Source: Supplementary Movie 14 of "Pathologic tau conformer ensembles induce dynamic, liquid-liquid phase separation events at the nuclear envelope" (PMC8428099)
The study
The authors add brain material containing misfolded tau to cultured human reporter cells and follow what the cells' own fluorescent tau does, and how the cells fare.

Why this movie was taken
It is one of several live recordings of seeded cells. The cells are HEK293-derived (clone DS1) and stably express the four-repeat domain of human tau, with two disease mutations, fused to YFP. They were seeded, using a lipid transfection reagent, with S1 brain fractions from aged TgTauP301L mice with neurological signs. Grey level is fluorescence, taken to be tau-YFP; there is no separate nuclear or membrane marker. Single panel, laser scanning confocal, 10 min per frame; the printed clock (h:min) runs from 00:00 to 13:10. Methods put live imaging at 6 days after seeding. Scale bar 10 µm.

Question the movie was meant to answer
How does the tau-YFP signal in seeded living cells behave over several hours, in position, shape, size and number?

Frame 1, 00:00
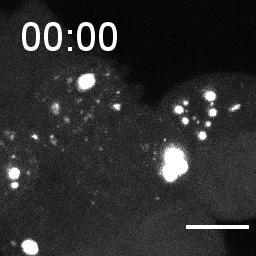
These HEK293-derived cells make a tau repeat domain fused to YFP, the segment that binds microtubules and also forms the core of tau fibrils. Without seeds, this reporter is generally known to stay soluble and spread diffusely. Misfolded tau from mouse brain, carried across the membrane by lipid reagent, can act as a template: soluble tau-YFP adds to it, changes shape and builds inclusions. Chaperones, the proteasome and autophagy can counter this by breaking up or clearing aggregates. The recording asks whether inclusions are fixed end products or keep moving, fusing, splitting and dissolving.

Six days after seeding, the cells are already well into aggregation. Adjoining cells keep a dim, diffuse tau-YFP pool, so monomer probably remains available, alongside much brighter deposits of several forms: a lobed mass about 4 by 6 µm, compact round bodies, a short rod and many faint specks. The lobes suggest that several inclusions have come together, though the saturated signal hides any internal boundaries. In the neighbouring cell, round inclusions of about 1–2 µm form a loose ring; with no nuclear marker, I cannot tell whether they lie in the nucleus or the cytoplasm. The specks could be new seeds, fragments or tau within degradative vesicles.

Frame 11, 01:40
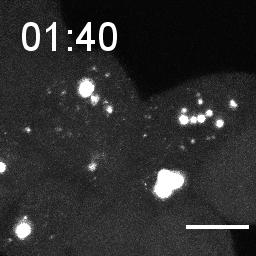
The inclusions are mobile inside the cells but hold together as bodies. The large mass turns and ends about 3 µm from where it began, most of that after 01:20, and it shows two or three lobes, depending on the view, throughout 100 minutes. A liquid droplet of this size would probably have rounded up, so the lobes behave more like stiff, gel-like or fibrillar tau stuck together, although saturation hides slow internal exchange. The cell margins shift much less, so cytoskeletal forces or cytoplasmic flow probably push it.

The neighbouring cell's round inclusions rearrange from a ring into a row without leaving their small territory. Two touch at 00:30 and are apart again by 00:40, showing that contact need not end in fusion.

In the upper-left cell, small deposits gather beside the compact inclusion while scattered specks become fewer. Capture, fragments budding off, clearance and drift out of focus could all explain this. Rounded, dim protrusions bulge from this cell's margin at 00:10 and are gone by 00:20, probably short-lived blebs. A hazy patch deeper in the cell mass comes and goes, and by 01:40 a brighter spot lies beside it, either tau-YFP condensing or an existing deposit coming into focus.

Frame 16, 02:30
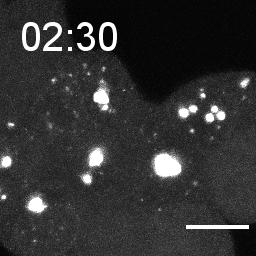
The large inclusion takes on a more compact outline. Its three lobes become two by 01:50, then an elongated body, and by 02:30 a nearly smooth oval about 4 µm across. This weakens my earlier case for stiff lobes, since they may be slowly coalescing. Equally, the mass may have turned so that one lobe sits behind another, and saturation hides any remaining seams.

Between the cells' deposits, the haze persists until 02:00. A bright wedge replaces it at 02:10, and two bodies are present by 02:20. So sudden a gain, preceded by blur, fits existing inclusions rising into the focal plane better than new tau assembly, though one splitting remains possible.

The neighbouring cell's row re-sorts into a pair and a trio. A small inclusion reaches the largest one at 02:20 and is no longer separate at 02:30, through either fusion or overlap. Its rod-like deposit travels almost 4 µm toward the cell margin, probably by transport or cytoplasmic flow.

The upper-left cell's margin puts out dim, rounded protrusions again at 02:00 and is smooth by 02:20, so its blebbing recurs while the cell persists.

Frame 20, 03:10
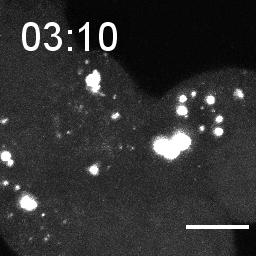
The large inclusion opens out again into three lobes, so its smooth oval at 02:30 was probably a rotated view, not the coalescence I considered. It is two-lobed at 02:40, a compact trefoil at 02:50, then extended to about 6 µm by 03:10, as it shifts roughly 3 µm toward the neighbouring cell's inclusions. This favours joined, cohesive tau bodies tumbling together, though some flexing at their junctions is possible.

The neighbouring cell's five round inclusions crowd, touch and then spread into an open ring by 03:10. Their number is unchanged, so these contacts did not become lasting fusions.

In the upper-left cell, a small deposit beside the compact inclusion separates by 02:40, and the two end more than 6 µm apart. It could be a fragment or merely a docked neighbour. One body between the deposits blurs and is nearly gone by 03:10, probably leaving focus as it had entered, although disassembly cannot be excluded.

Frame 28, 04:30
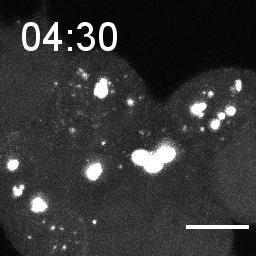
The large inclusion keeps tumbling as a joined unit. Its lobes line up, foreshorten and pack into a trefoil at 04:20, then open by 04:30 into a V about 7 µm long, wider than before. Such a change within 10 minutes suggests the joints between tau bodies bend as well as rotate. The mass has also drifted some 3 µm away from the neighbouring cell's inclusions, reversing its earlier shift, which argues against steady directed transport.

The body that blurred out at 03:10 returns as haze at 03:20 and is sharp by 03:40, so it had left focus rather than disassembled. It meets a smaller deposit, and from 04:00 they appear as one body about 2.7 µm across. That could be lasting fusion or overlap in depth.

The neighbouring cell's five main inclusions hold their ring until 03:50, then crowd into a pair and a row of three. The pair, already touching at 03:30, stays joined to 04:30 with a notch still marking the two bodies: long contact that could be the start of fusion.

In the lower-left cell, two small deposits join into a lobed cluster, probably by sticking. A faint curved rim, clearest at 04:30, partly surrounds this cell's fine puncta; it may be the nuclear envelope, with the puncta inside the nucleus.

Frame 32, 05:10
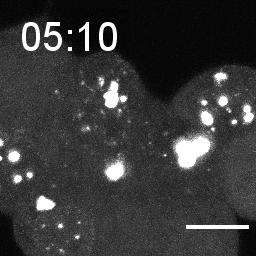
Two round tau inclusions in the neighbouring cell probably fuse, while contacts elsewhere come undone. The pair that had stayed joined for more than an hour loses its notch after 04:40 and is one smooth body about 2.3 µm across by 05:00, so five round inclusions become four. Such slow rounding suggests viscous or gel-like tau, although a single plane cannot exclude overlap in depth.

The body between the deposits instead shows two parts at 04:50, a round inclusion with a smaller one beside it, then looks single again by 05:10, so its apparent union was contact or overlap. The lower-left cell's lobed cluster also came apart, leaving two compact deposits about 2 µm apart.

The large inclusion opens from a V to an L, then repacks into a trefoil, still joined. It moves about 6 µm toward the neighbouring cell's inclusions, some 4 µm of that after 05:00. The middle body moves in a different direction in that same step, so local cytoplasmic forces are more likely than drift.

In the upper-left cell, a small deposit closes from about 5 to 2 µm of the compact inclusion, probably docking.

At 05:00 the lower-left cell's rim is about 8 µm wide and surrounds the puncta, with the largest deposit outside, as expected for tau-YFP at the nuclear envelope. In related tau biosensor cells, cytoplasmic aggregates are followed by perinuclear rings and then nuclear aggregates (PMC12934672).

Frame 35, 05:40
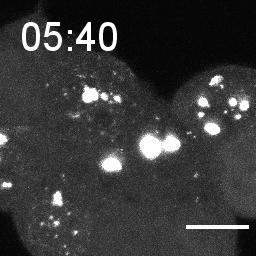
The largest tau assembly now looks like two bodies held by a narrow neck, so its joints may be loosening. The trefoil opens at 05:20, shows two broad lobes at 05:30, and by 05:40 the link is dimmer than the bodies it joins. The third lobe is probably hidden behind another, so true fission is not established. The assembly also reverses, moving about 5 µm away from the neighbouring cell's inclusions, about 4 µm of it after 05:30, while the middle body shifts only about 1 µm; this again points to local forces.

The upper-left cell's compact inclusion loses its lobe at 05:20, which looks more like undocking than disassembly, and small deposits then line up beside it. Its margin is briefly ragged at 05:30, probably another bleb. In the lower-left cell, one small deposit elongates and resolves into two specks by 05:30, through fragmentation or a hidden pair turning into view.

The neighbouring cell's seven brightest inclusions can be matched throughout. The body formed by the joined pair stays a single smooth oval, which supports fusion over chance overlap, while another touching pair separates and nothing visibly dissolves.

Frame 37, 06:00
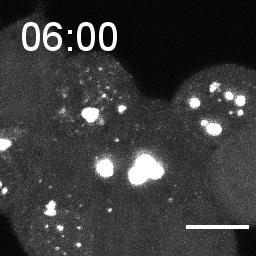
The largest tau assembly did not break apart. Its narrow neck has given way to three abutting lobes by 05:50, and by 06:00 they form a tight trefoil. The third lobe was therefore hidden at 05:40, and the apparent loosening was probably reorientation, perhaps with bending at the joints. The assembly moves about 4 µm deeper into the cell mass, mostly before 05:50, while the middle body shifts about 2 µm and then partly returns, so local forces again fit better than shared drift.

The upper-left cell's compact inclusion travels about 3 µm the same way. The nearer small deposit beside it gives way to a hazy cluster of specks by 05:50, and many specks are scattered toward the cell margin by 06:00. This could be tau-YFP fragmenting or existing material moving into focus; their origin cannot be traced.

In the neighbouring cell, a small inclusion now touches the largest but remains distinct, so this is contact, not fusion.

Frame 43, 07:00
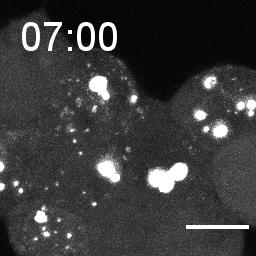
The tau assemblies keep changing layout without visibly losing material, and one inclusion shows internal structure. The largest assembly shifts about 3 µm toward the upper-left cell by 06:10, then travels back past its starting point. It looks like a two-lobed dumbbell at 06:50, but three lobes return by 07:00 as an open V, so the narrow neck again did not mean fission.

The middle inclusion elongates from 06:20, and by 06:40 a round body about 1.3 µm across stands out at its edge, then tucks back by 07:00. This supports a loosely attached pair over a fused one, though budding is possible.

The upper-left cell's compact inclusion moves about 5 µm toward the cell margin. Hazy material below it gives way to a sharp deposit at 06:50, and a similar deposit abuts the inclusion at 07:00: probably docking after refocusing, though local condensation is possible.

In the neighbouring cell, the touching small inclusion separates, confirming reversible contact, while the oval formed by fusion stays single. The deposit that began as a short rod near the margin, now about 2 µm across, becomes C-shaped with a dim centre from 06:40, perhaps a curled cluster or tau around a vesicle. Its irregular form sets it apart from the smooth round bodies.

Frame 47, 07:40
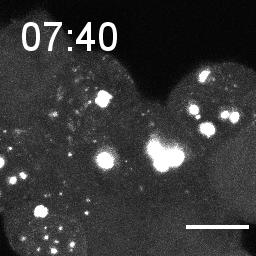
The tau deposits in the middle of the field and in the upper-left cell simplify in outline, but clustering and turning explain this better than liquid fusion. The middle inclusion loses its attached round body at 07:10 and is nearly round, about 3 µm across, by 07:40. The same pair has looked single before and come apart, and the blurred halo suggests material above or below the plane, so lasting fusion is unproven.

In the upper-left cell, a deposit some 6 µm from the compact inclusion closes to 3–4 µm by 07:30 and is no longer separate at 07:40. The inclusion now has an angular outline, as if small bodies are packed together without relaxing into a sphere; loss of the deposit from focus remains possible.

The largest assembly retreats slightly, then travels about 5 µm toward the cleft between the cells after 07:20, keeping three lobes.

The neighbouring cell behaves differently: the oval formed from two round bodies is still single more than two and a half hours after it smoothed, the firmest fusion so far. Its C-shaped deposit becomes a short, solid rod, which favours a turning or refolding cluster over my suggestion of tau around a vesicle, without excluding it.

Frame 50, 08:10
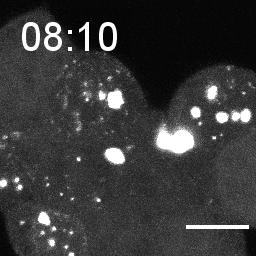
Tau-YFP contacts continue to loosen and re-form. The middle inclusion was not settling into a sphere: as its blurred halo clears, it shows a bump at 08:00 and a sharp oval about 3 by 2 µm at 08:10, so its near-round look at 07:40 owed something to defocus. The pair may still be joined, now seen side-on.

The largest assembly moves another 3 µm toward the cleft. One lobe stretches toward the margin at 07:50, then blurs as the others dominate, probably tilting out of plane.

In the upper-left cell, a small deposit lies beside the compact inclusion from 08:00 and is separate at 08:10, through undocking or refocusing. This cell's margin also bulges dimly at 08:00 and is smooth again by 08:10, another short-lived bleb.

In the lower-left area, one small deposit resolves into two specks at 07:50 that stay separate, by fragmentation or a loosened doublet. The rim around that cell's puncta is visible again from 08:00, with the largest deposit overlapping its edge. In the neighbouring cell, the oval formed by fusion nears the touching pair and looks smaller and rounder, probably seen end-on, though material loss is possible.

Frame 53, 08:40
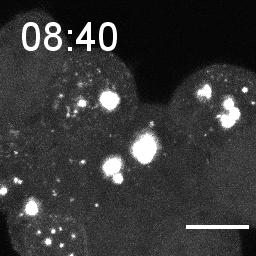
The paired tau bodies of the middle inclusion now show themselves plainly, so the smooth oval at 08:10 was not a fusion. A small body bulges out by 08:20, is joined only by a fine neck at 08:30, and by 08:40 has swung round the larger one while still touching it: a loose, pivoting contact.

The largest assembly moves about 5 µm back from the cleft, and its two lobes foreshorten into one egg-shaped outline, probably by turning end-on. In the upper-left cell, the small deposit drifts steadily from about 2 to over 4 µm from the compact inclusion, favouring undocking over refocusing.

The neighbouring cell's round inclusions gather into a hooked chain with three lobes, so one of the four is hidden, out of focus or merged. Its short rod is notched again, supporting a turning cluster.

In the lower-left cell, the speckled rim, about 8 µm wide, is plain around the small puncta, while the largest deposit moves away outside it. This is probably the nuclear envelope around intranuclear tau, because similarly seeded cells in a companion recording show the same speckled rim enclosing round droplets, with ragged masses outside; no marker confirms it here.

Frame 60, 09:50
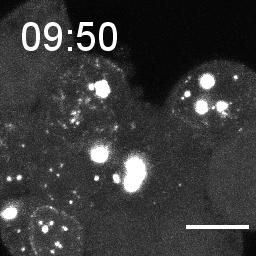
The middle inclusion's pair comes fully apart, so its long-lived contact was reversible docking or a neck that broke. The small body is already free at 08:50, drifts to almost 6 µm from its partner, and by 09:50 lies beside the largest assembly. That assembly reopens into two lobes, closes on the middle inclusion by 09:20 without merging, then moves away.

In the upper-left cell, a small deposit comes to abut the compact inclusion by 09:20, probably redocking. Faint, irregular protrusions appear beyond its margin from 09:20, suggesting blebbing or membrane ruffling, although the cell persists.

The lower-left cell's speckled rim stays closed around the puncta, with the largest deposit outside. This strengthens the case for tau-YFP at the nuclear envelope and separate intranuclear puncta. The neighbouring cell shows a similar partial rim, perhaps explaining its inclusions' confined territory. There, four larger inclusions at 09:30 become three from 09:40, one round and about 2.4 µm across: a candidate fusion, but overlap remains possible.

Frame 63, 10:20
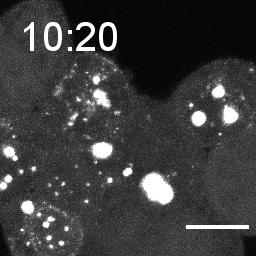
The neighbouring cell's candidate fusion is not undone: the round tau body about 2.4 µm across that appeared at 09:40 stays single and smooth through 10:20. Four larger inclusions are seen at 10:00 and 10:10, but the extra one emerges beside a different inclusion, so it was probably hidden there. This makes fusion of the former touching pair likelier, though a partner slipping out from beneath it cannot be excluded. At 10:20 three are seen, one teardrop-shaped, probably two bodies overlapping. A faint rim curves around the whole group at 10:00, suggesting that these round bodies lie in the nucleus.

The largest assembly moves about 4 µm away from the middle inclusion, most of it by 10:00, and swings round while staying two-lobed. The small body freed earlier touches another deposit at 10:00, then parts to about 3 µm: brief docking.

The upper-left cell's compact inclusion becomes three-lobed, then long and ragged, and its abutting deposit ends about 3 µm away among more specks. Partial break-up is possible, but rotation and refocusing remain alternatives. A rounded, dim protrusion bulges from this cell's margin at 10:10 and is gone at 10:20, strengthening the case for blebbing.

The lower-left cell's largest deposit reaches the speckled rim but stays outside, as expected if the nuclear envelope bars it. New bright bodies enter from beyond the field, so they are not new assembly.

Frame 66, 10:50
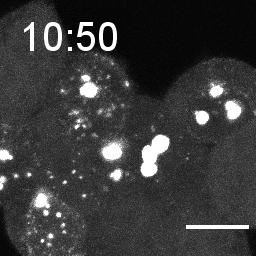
The largest tau assembly unfolds into a chain about 7 µm long, showing that its bodies have stayed distinct through nearly 11 hours of contact. Its hidden third lobe reappears in a trefoil by 10:30, the trefoil opens to an L by 10:40, and by 10:50 the end bodies lie far apart. Bending at sticky joints is likely, though rotation may contribute. The chain also moves about 5 µm toward the cleft, most of it after 10:40, while the middle inclusion shifts under 2 µm.

The upper-left cell's ragged inclusion is compact again by 10:50 with a small deposit abutting it, so the partial break-up I considered now looks less likely than turning or refocusing. Its margin ruffles at 10:30 and smooths by 10:40.

The neighbouring cell's teardrop becomes clearly notched, supporting two overlapping bodies, while its round body of about 2.3 µm stays single. The body freed earlier gains a lobe as a smaller deposit reaches it, probably docking. In the lower-left cell, the largest deposit slides along the speckled rim to its top; the rim remains visible at 10:50 and still encloses the puncta, consistent with a deposit resting against the nuclear envelope.

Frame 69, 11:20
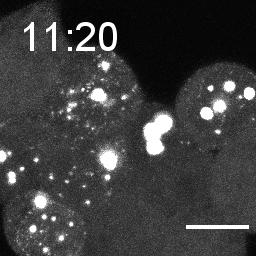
The neighbouring cell's tau inclusions come apart again: its notched pair has split by 11:00, confirming two touching bodies. Four larger inclusions are then countable, and by 11:20 they are widely spread apart from one near-touching pair. Three small ones become visible from 11:10, probably rising into focus, though shedding of fragments is possible.

The freed body loses the lobe it gained by 11:00, then approaches its former partner. By 11:10 it forms a lobed tail on the middle inclusion, and by 11:20 the inclusion is pear-shaped with only a small deposit below: redocking, with fusion unproven.

The largest assembly stays a bent, three-lobed chain about 7 µm long as it travels some 3.5 µm farther toward the cleft.

The upper-left cell's compact inclusion fades into a hazy cluster at 11:10 but is bright again by 11:20, so it probably left focus rather than disassembled. Its abutting deposit ends nearly 5 µm away, and its margin bulges briefly at 11:10. In the lower-left cell, the largest deposit stays against the top of the speckled rim, which continues to enclose the puncta.

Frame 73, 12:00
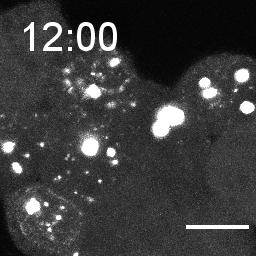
Around the middle inclusion, tau bodies keep exchanging contacts without lasting fusion. The inclusion sheds its lobed tail: a small body lies at its opposite edge at 11:40, then two separate deposits sit 3–5 µm away, so the redocking at 11:20 was probably reversible too. The remaining body is nearly round, about 3 µm across.

The largest assembly overlaps its lobes into a dumbbell, then shows three again at 12:00. Its 3 µm shift accompanies an outward advance of the cell margin at the cleft, so cell spreading may be carrying it this time.

In the neighbouring cell, four larger inclusions persist, two touching from 11:40, while most of its small ones vanish, probably out of focus.

The lower-left cell's largest deposit now lies inside the speckled rim's outline from 11:50. This need not argue against a nuclear envelope: a deposit lying against the nucleus can press into it or sit above or below it, and in a companion recording of seeded cells a large tau mass beside the nucleus indents the bright rim. In the upper-left cell, specks form curved arcs by 11:50, perhaps tau-YFP around the nucleus or vesicles.

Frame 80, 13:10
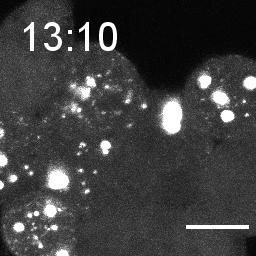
By the end, tau inclusions still move, meet and separate, with no complete dissolution of a large body. The neighbouring cell's pair overlaps at 12:10 and is apart by 12:50, leaving four larger inclusions. They measure about 2.1–2.7 µm across, against 1.1–1.7 µm for the five main ones at 00:00, so fewer, larger bodies remain, as fusion and continued growth would produce, though saturation and focus inflate apparent size. Two small deposits near the middle inclusion join by 12:50 and look like one at 13:00, but are two-lobed again at 13:10.

The middle inclusion travels about 7 µm toward the lower-left cell, while the largest assembly ends only about 1 µm away, as a near-smooth rod roughly 5.6 µm long. Past reversals make overlapping lobes likelier than coalescence.

In the upper-left cell, the compact inclusion becomes smaller and hazier among specks: partial break-up or defocus. In the lower-left cell, a body appears below the largest deposit at 12:20, through shedding or refocusing, and that deposit straddles the faint rim, probably pressed against or lying over the nucleus.

The cells remain intact despite repeated blebbing in one of them, so these inclusions are not acutely lethal over 13 hours; longer-term harm remains untested here.

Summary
The tau repeat domain-YFP in these cells is normally soluble. Seeds of misfolded tau are known to template its conversion into inclusions. At 00:00, six days after seeding, the cells already hold bright inclusions beside a dim diffuse pool, so the movie follows established aggregates rather than their first formation.

Over 13 hours two kinds of inclusion behave differently. The lobed assemblies turn, touch and part without merging. The largest alternates between compact and open forms: an oval at 02:30, a V at 04:30, a trefoil at 06:00, a 7 µm chain at 10:50 and a rod at 13:10. The middle inclusion's small partner pivots at 08:40, separates by 08:50 and apparently redocks at 11:20, only for small bodies to come away again by 12:00. The neighbouring cell's smooth round inclusions also part often, but one pair joined from 03:30 becomes a single body by 05:00 and stays so for almost three hours, probably by fusion. A second pair may fuse at 09:40. A speckled rim, probably the nuclear envelope, surrounds puncta in the lower-left cell. The upper-left cell's compact inclusion becomes a hazy cluster, through break-up or defocus, and its margin blebs repeatedly from 00:10 to 11:10. The cells stay intact.

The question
The movie answers much of this. Position and apparent shape change clearly: inclusions move several micrometres, often back and forth and independently of one another (05:10, 05:40), and the largest assembly repeatedly rearranges (02:30–03:10, 10:20–10:50). Contacts are often reversible (04:50, 08:40–08:50), but not always (03:30–05:00). In the neighbouring cell five main round bodies, 1.1–1.7 µm across, give way to four larger inclusions of 2.1–2.7 µm. In the lower-left cell the puncta become more numerous and brighter. Some of these gains may be focus: saturation hides internal boundaries, a single plane cannot exclude overlap, some deposits enter from beyond the field, and the diffuse signal rises over the first six hours even in inclusion-free cells. True fission and complete dissolution of a large body are not established. A companion recording of cells given normal mouse brain stays diffuse, so the inclusions depend on seeding. An adjoining inclusion-free cell gains none here.

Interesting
1. Lobed assemblies stay distinct for 13 hours, while two smooth round bodies probably fuse and round up over more than an hour. The first may be solid, sticky tau and the second viscous droplets. I am fairly confident about the first fusion, less about the material states. Unsaturated z-stacks with photobleaching, or photoconverting one partner, would test for exchange.

2. The lower-left cell's speckled rim is visible by 04:30 and plain from 08:40; a partial rim also encloses the neighbouring cell's round bodies at 09:50–10:00. I am fairly confident that this is tau-YFP at the nuclear envelope with intranuclear inclusions. Related biosensor cells form perinuclear tau rings and then nuclear aggregates in nuclear speckles (PMC12934672). The large deposit straddling the rim at the end probably presses on the nucleus. A lamin marker with z-stacks would decide.

3. The upper-left cell's single compact body at 00:00 is a ragged cluster among specks at 10:20 and again at 13:10. Chaperone-driven fragmentation could produce this; VCP is known to disaggregate tau inclusions in HEK293 cells and to release new seeds (PMC9894937). My confidence is low, because the inclusion looked compact again at 10:50 and defocus can mimic dispersal. Volumetric tracking of total signal, with and without VCP inhibition, would separate break-up from movement.

